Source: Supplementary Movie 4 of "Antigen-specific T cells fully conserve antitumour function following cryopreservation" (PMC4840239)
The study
The authors compare mouse tumour-reactive CD8+ T cells that were frozen during culture and thawed with T cells kept in culture without freezing, testing killing, cytokine release, 3D migration and behaviour in tumours.

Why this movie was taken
It is one of four conditions in the 3D migration assay (frozen or fresh T cells, each with target or non-target tumour cells). This one shows freshly isolated, never frozen OT-I effector T cells, day 7 after isolation, mixed 1:1 with EL-4 lymphoma cells pulsed with SIINFEKL, the peptide the OT-I receptor recognises (targets), in a collagen I gel. T cells express GFP-Lifeact, an F-actin label (green); EL-4 cells carry the dye CMTMR (shown in magenta; colours inferred from the labels used). Single panel, confocal maximum intensity projection of a volume about 65 µm deep (1.6 µm steps), so cells that overlap may lie at different depths. One frame every 20 s for about 1 h; clock in h:min:s. Scale bar 50 µm.

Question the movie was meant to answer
How do the T cells move and interact with the tumour cells in a 3D matrix when the tumour cells carry the recognised peptide?

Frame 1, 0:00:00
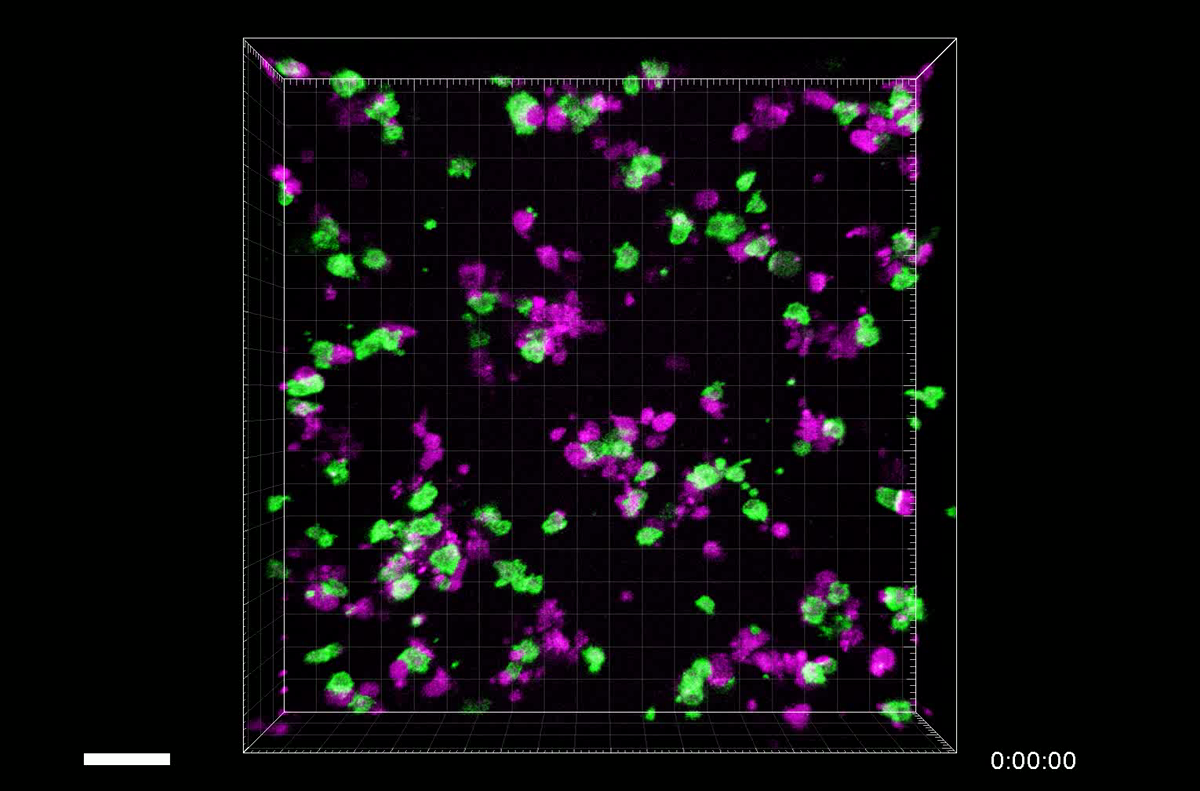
These are effector OT-I CD8+ T cells sharing a collagen I gel with EL-4 lymphoma cells that display SIINFEKL on the MHC class I molecule H-2Kb. In other 3D work, effector T cells crawl through collagen in an amoeboid way, with actin polymerisation pushing the front and myosin contraction pulling up the rear. When the T-cell receptor binds its peptide, calcium signalling and integrin adhesion usually stop the cell, actin is reorganised at the contact, and perforin and granzymes are released into the target, after which the T cell may detach and search again. The movie asks how far antigen replaces searching with sustained contact.

Many T cells already lie against EL-4 cells, singly or in mixed clusters, so engagement has probably begun before recording, although cells at different depths can overlap in this projection. Other T cells stand alone; several have irregular, Lifeact-rich edges or short protrusions, consistent with active cortical actin, while others are rounder. Some EL-4 cells are smooth and round, but small CMTMR-labelled bodies surround several clusters. These could be fragments of targets already killed, or debris from preparation. One frame cannot show which T cells are arrested, or whether any contact is a functional synapse.

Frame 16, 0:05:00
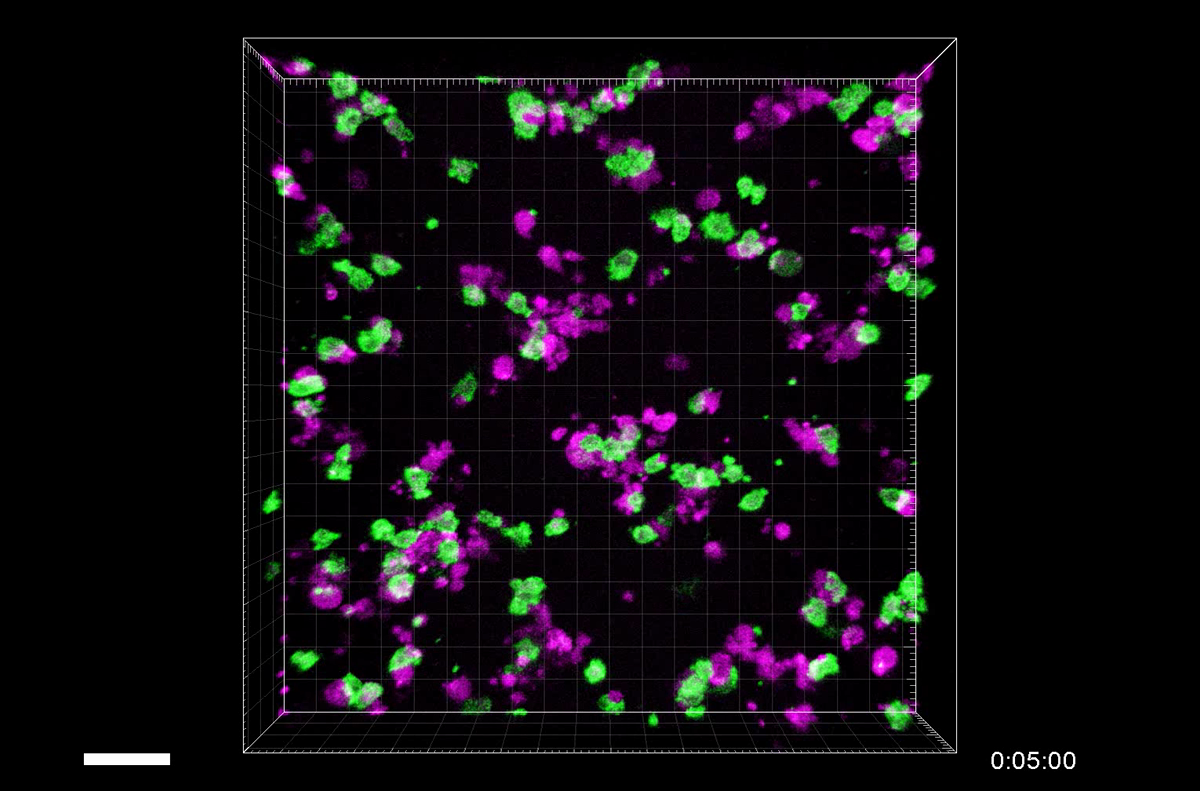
Antigen appears to be holding most T cells locally rather than stopping them outright. Over five minutes, most T cells touching EL-4 cells stay within about a cell diameter of where they began, and the mixed clusters persist. In other work, effector T cells crawling freely in collagen cover several µm per minute, so this confinement fits adhesion triggered by receptor signalling, although dense gel could also slow them.

The actin cortex stays active: a Lifeact-bright T-cell group below the largest cluster changes from elongated to compact and lobed almost in place, and beside that cluster two overlapping T cells draw apart. A deeper or dimmer T cell overlaps a rounded EL-4 cell, then ends up clear of it, perhaps a brief contact without stable arrest. An elongated EL-4 cell or group also becomes more compact near a T cell, which could be its own motility or pulling by the T cell. No target clearly breaks up or loses its dye, so killing is not shown here.

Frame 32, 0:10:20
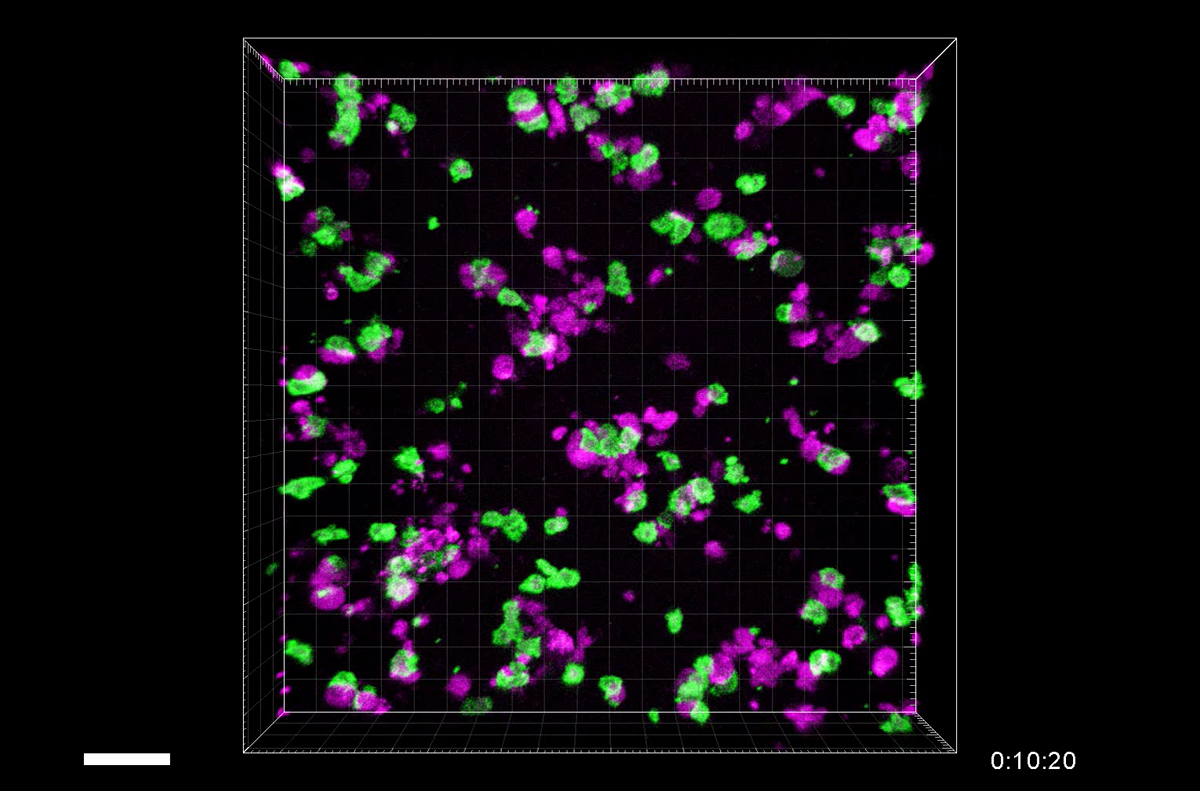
Engagement now looks mixed: some T cells keep their targets while others detach and crawl on. T cells stay pressed against the same EL-4 cells in several pairs and in the central cluster, consistent with antigen-driven adhesion. Elsewhere, T cells leave the upper edge of the largest cluster, and the group below it separates into individual cells, some moving down to nearby EL-4 cells. My earlier emphasis on local holding therefore applies only to part of the population. Near the left edge, an isolated T cell elongates and advances at about 4 µm per minute.

Above the largest cluster, a T cell presses against the EL-4 cell that had become compact, then shifts off trailing a thin Lifeact-positive tail, probably a rear still held by adhesion. The EL-4 cell shrinks over the same minutes to about half its bright area, and a ring of small, separate CMTMR bodies is left where the T cell sat. This order fits a target starting to fragment after a lethal hit, but the cell sinking out of the imaged depth over older debris would look similar. One dim, isolated T cell shrinks to small Lifeact pieces, through fragmentation or departure from the imaged depth.

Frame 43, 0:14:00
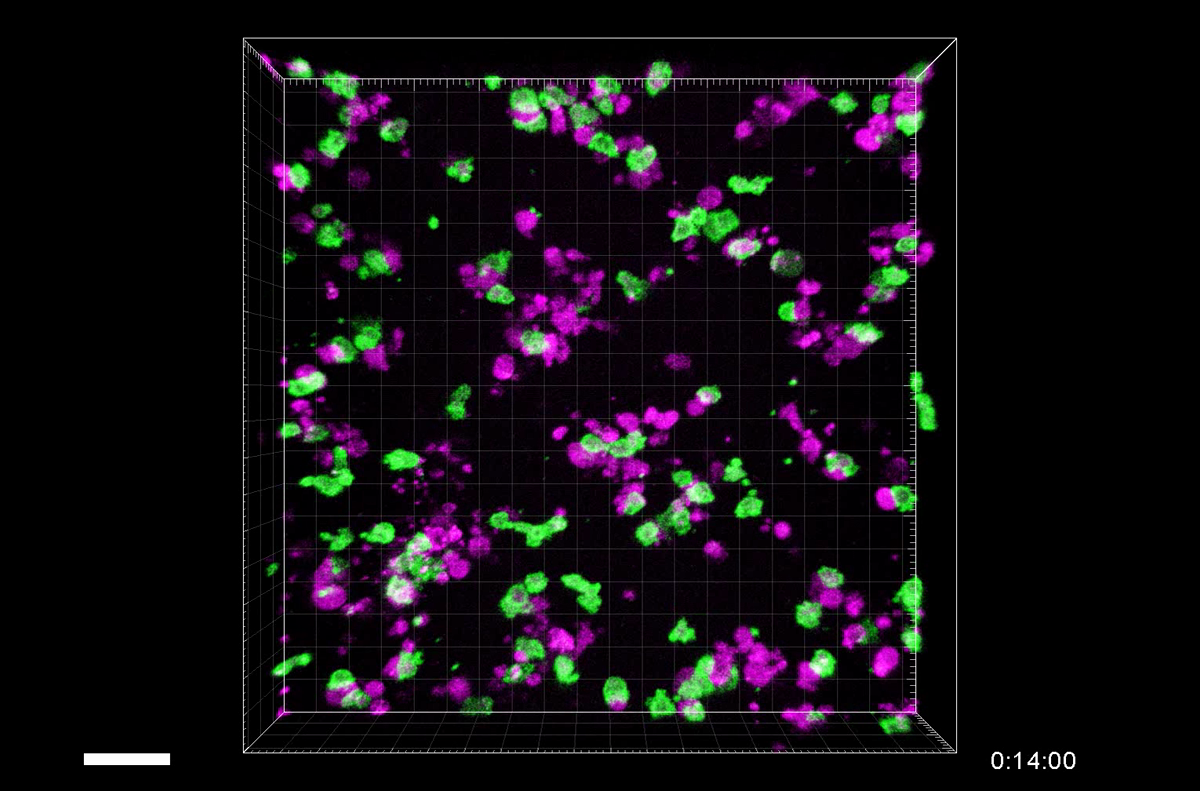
The T cells continue to split between holding targets and searching, while one target goes to pieces. Above the largest cluster, the EL-4 cell that had been shrinking beside a T cell no longer has a single body: its last compact part divides into two or three small round CMTMR bodies beside those already there, with the T cell now a few µm away. Apoptotic fragmentation after attack is the likeliest reading, since the bodies stay sharp, but no death reporter is present and a change of depth is not excluded.

In the central cluster and in several T cell–EL-4 pairs, T cells reshape against their targets without leaving. Within the largest cluster, T cells spread inward and cover more of the granular EL-4 material, so this site is still drawing or holding T cells.

Below it, a loose T cell elongates, with a broad end and a thinner one, and crawls away at roughly 5 µm per minute. Lone EL-4 cells barely shift, so this is active migration rather than gel drift. To the cluster's right, T cells stretch into a chain, probably meeting one another, although depth overlap could mimic contact.

The isolated T cell I described as shrinking to pieces is again an intact, elongated cell, so it had probably left the imaged depth.

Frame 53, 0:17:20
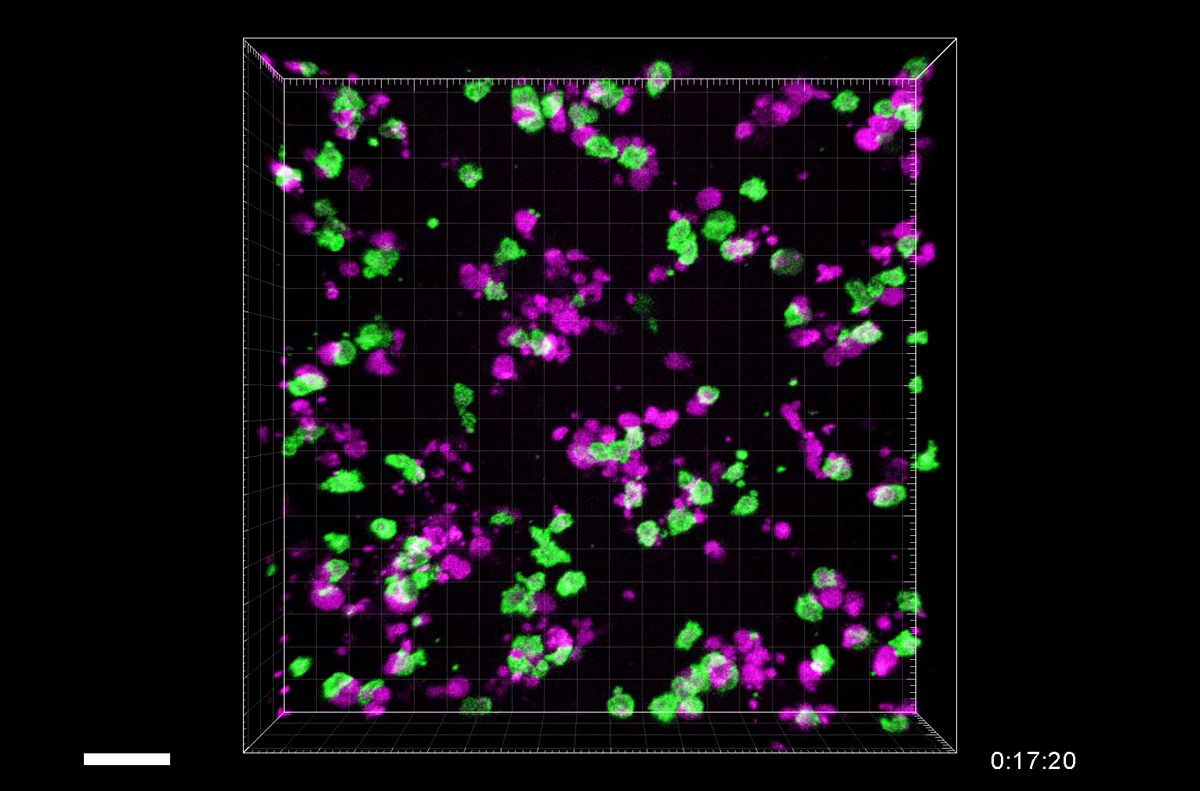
The T cells are tightening contacts with some targets while others pause or keep searching. Near the right edge, a T cell that sat beside an EL-4 cell comes to overlap much of it, and near the lower middle a T cell moves up onto an EL-4 cell and flattens against it. Both fit actin-driven spreading after antigen recognition, though cells stacked in depth could mimic the first. The central cluster's T cells shift among the same EL-4 cells without dispersing.

The crawling cell below the largest cluster draws in its thin end and rounds up with no visible target, so pausing alone does not prove antigen engagement. The chain of T cells there contracts into a branched clump, leaving one end behind. At the right margin, a T cell separates from an elongated pair and travels at about 7 µm per minute.

A T cell near the upper EL-4 cluster fades to dim pieces, probably leaving the imaged depth. The EL-4 bodies above the largest cluster stay separate, and no further target visibly breaks apart.

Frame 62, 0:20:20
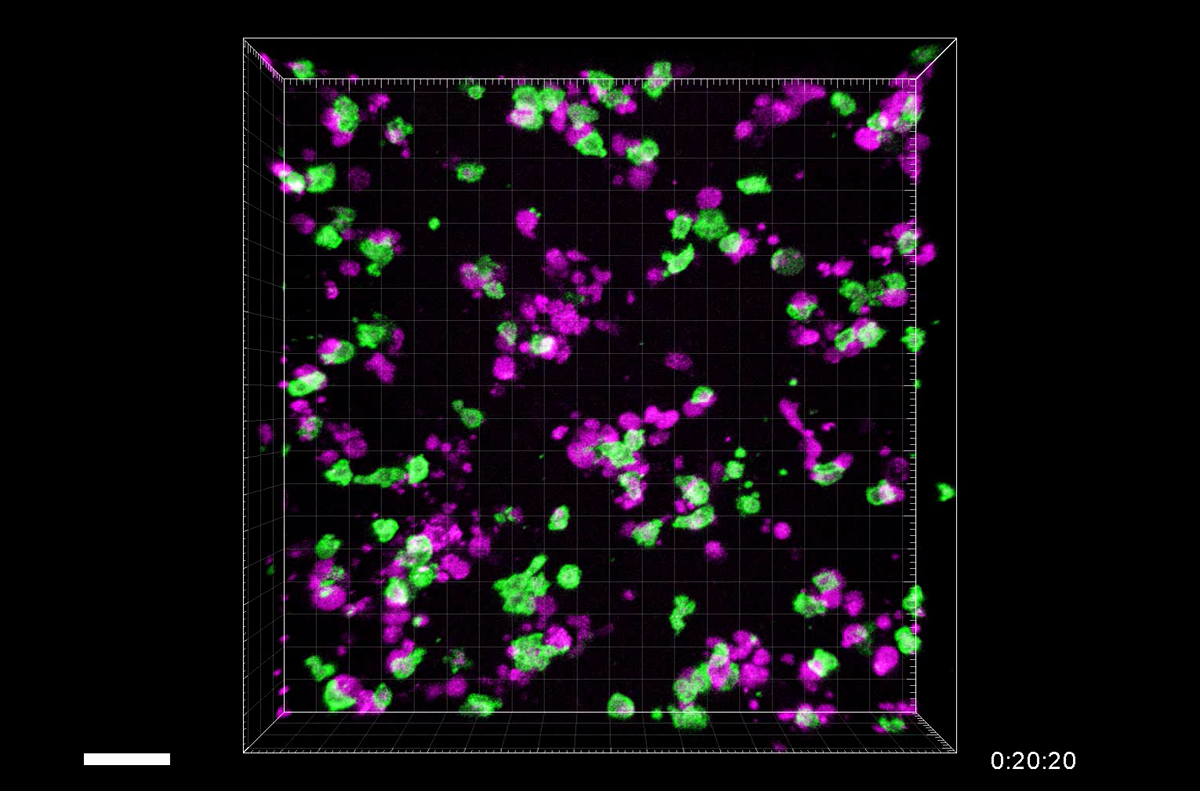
Searching T cells are now joining other T cells that already sit near targets, while engaged cells mostly hold. The branched clump beside the largest cluster comes apart: its small upper cell is left behind, and the main body elongates and crawls down at several µm per minute. It merges with T cells around a dim EL-4 cell, still trailing a narrow Lifeact-positive extension, probably a rear not yet pulled in. Recruitment toward the engaged group is possible, but a chance encounter would look the same.

Above the largest cluster, what looked like one T cell resolves into two as one stretches into a thin body and reaches a neighbouring T cell. A T-cell pair in the upper right also separates, so T cell–T cell contacts appear short-lived.

Against the elongated EL-4 group on the right, a T cell flattens into a crescent, consistent with synapse-like spreading. The central cluster's T cells stay put, and no EL-4 cell clearly breaks up, so contact is still not proof of killing.

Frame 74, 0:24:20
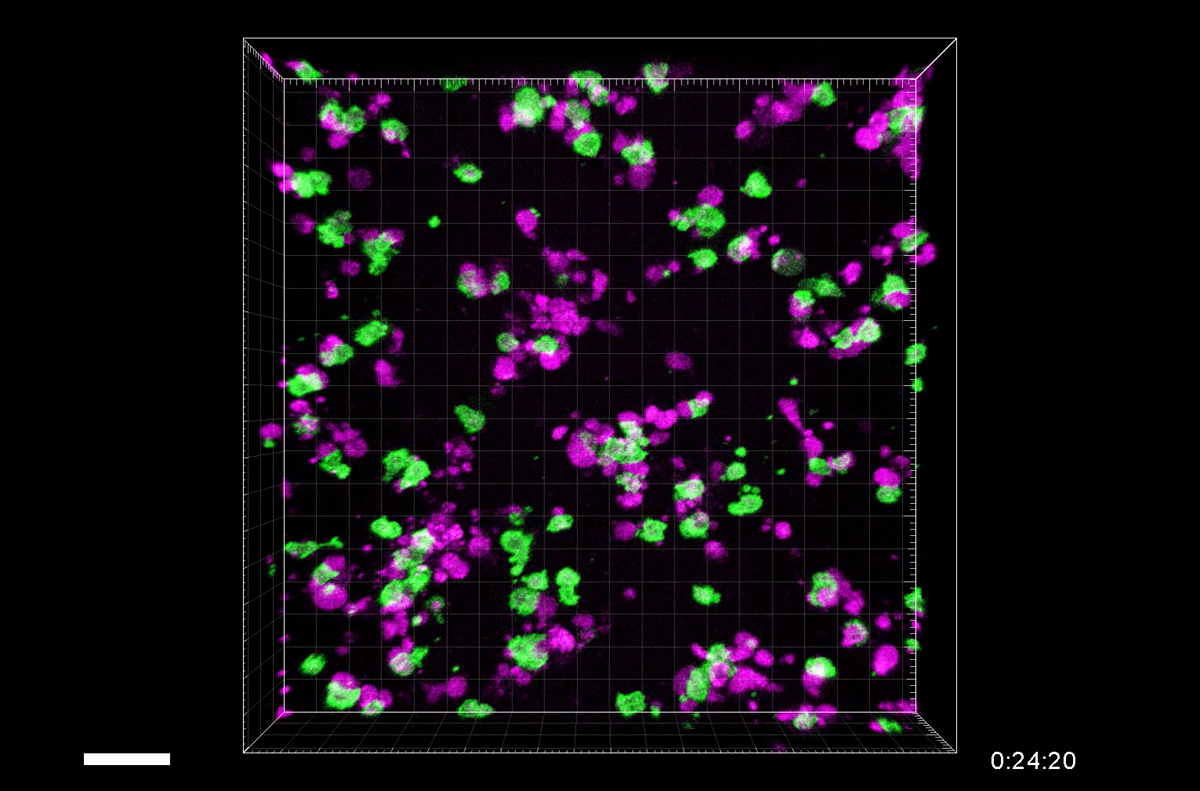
T cell gatherings near the targets are loosening as quickly as they form, while the central cluster's T cells keep holding their EL-4 cells. The group that had merged around the dim EL-4 cell divides: one T cell crawls back up at roughly 4 µm per minute with a narrow Lifeact-positive rear, while others stay by the target. This weakens the idea of lasting recruitment. Left of the centre, an elongated T cell broadens and presses against another T cell.

The crescent against the elongated EL-4 group on the right resolves into two adjoining Lifeact-positive areas, probably two T cells, each still against EL-4 material. Part of that apparent spreading was therefore overlap between neighbours, but contact there continues. A small rounded EL-4 body now lies on the far side of the T cell from the rest of the strand, either a separate cell uncovered or a piece parted from it. Near the right edge, a T cell that overlapped an EL-4 cell now sits below it, still touching. An EL-4 cell brightens beside a T cell right of the loosening group, probably entering the imaged depth. Killing remains unproven.

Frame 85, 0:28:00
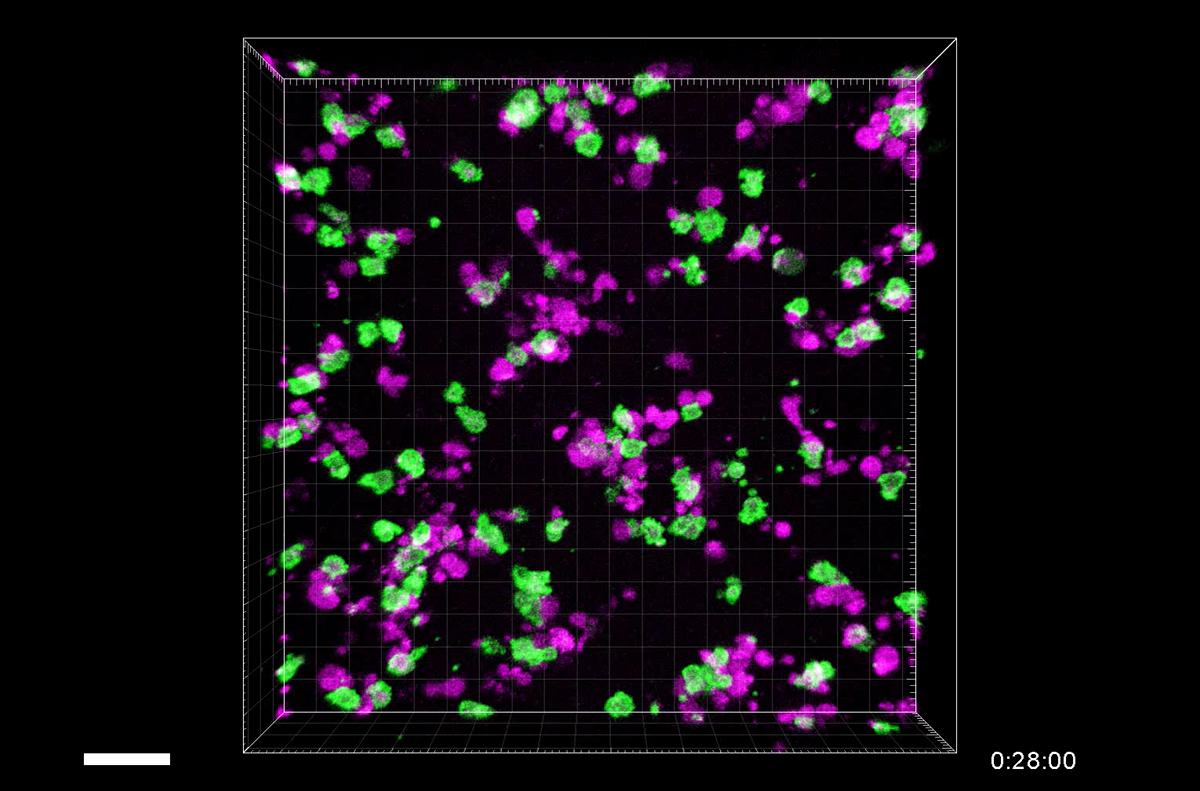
T cells are again switching between contacts, and some now return to clusters they or their neighbours left. The T cell that had left the dim EL-4 cell keeps crawling, at about 5 µm per minute, and reaches the edge of the largest cluster. A second T cell stretches across to the group beside that EL-4 cell within about a minute, then draws in to form a compact mass with blunt protrusions, so the site loosens and refills by exchange. Renewed antigen contact, local cues or chance could explain both moves.

The pair left of the central cluster separates, supporting brief T cell–T cell contact. The central cluster is less stable than I described: T-cell coverage shrinks and one lower T cell dims, through departure or a change in depth.

T cells at the lower left and lower right shift aside, uncovering EL-4 cells that remain rounded and dye-filled. Contact had therefore not visibly destroyed these targets, though early lethal damage could be invisible here. Among the small bodies above the largest cluster, an EL-4 cell brightens and fills out. It is probably another cell rising into view, but the return of the cell I saw break up cannot be ruled out.

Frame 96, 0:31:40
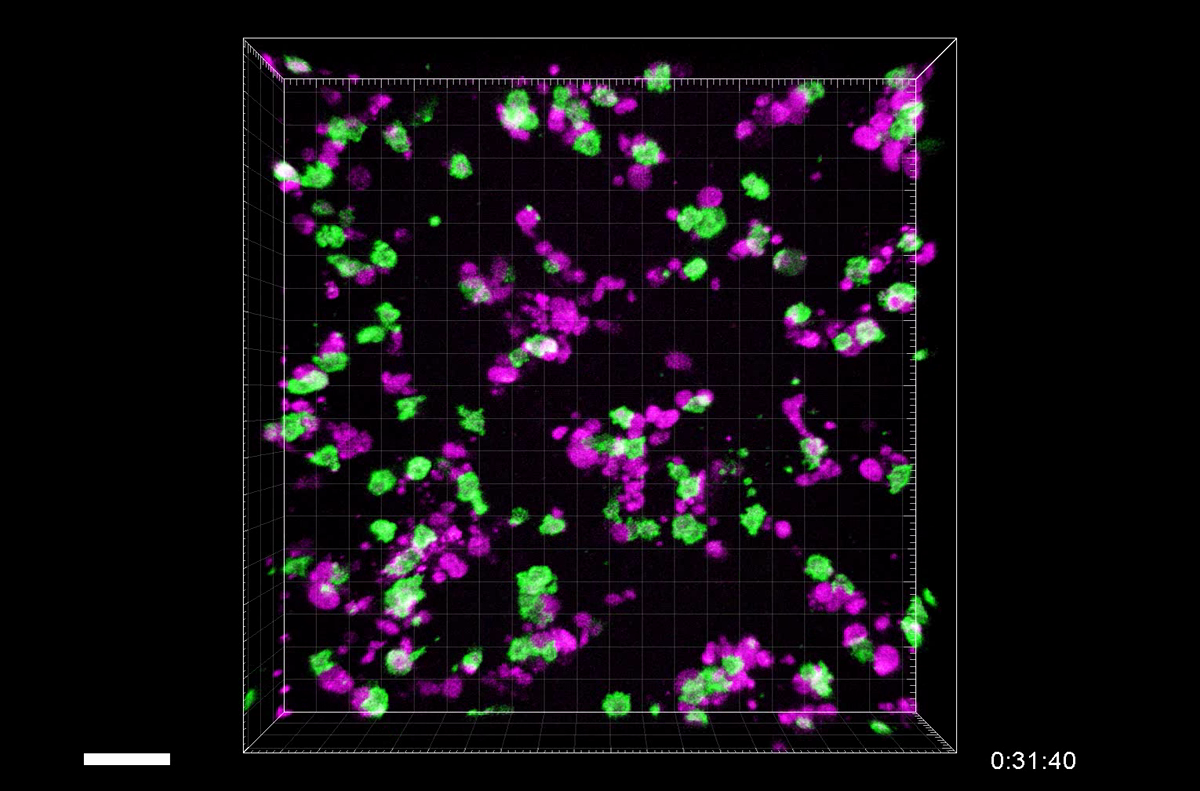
One T cell is lost abruptly here, while the others still divide between holding targets and passing through. Right of the central cluster, a rounded T cell that had stayed in place beside a faint EL-4 cell collapses between 0:29:00 and 0:29:40: its Lifeact signal drops by about half, leaving dim specks where it stood. A T cell leaving the imaged depth would fade without such fragments, so this is probably T-cell death; the movie does not report its cause.

The T cell that had reached the right edge of the largest cluster crawls on upward at about 7 µm per minute, faster than before, with a broad front and a narrower Lifeact-positive rear. Reaching targets is therefore not enough to arrest it. The T-cell group below extends a long protrusion toward the cluster for about two minutes, then withdraws it, as if attachment outcompeted the advance.

Above the largest cluster, two T cells touch and part, and one crawls off toward an EL-4 cell. At the lower left, one T cell moves away from a rounded EL-4 cell while another arrives, so that target is probably visited serially yet stays intact.

Fine CMTMR bodies scatter more widely above the largest cluster, newly shed or displaced by moving T cells.

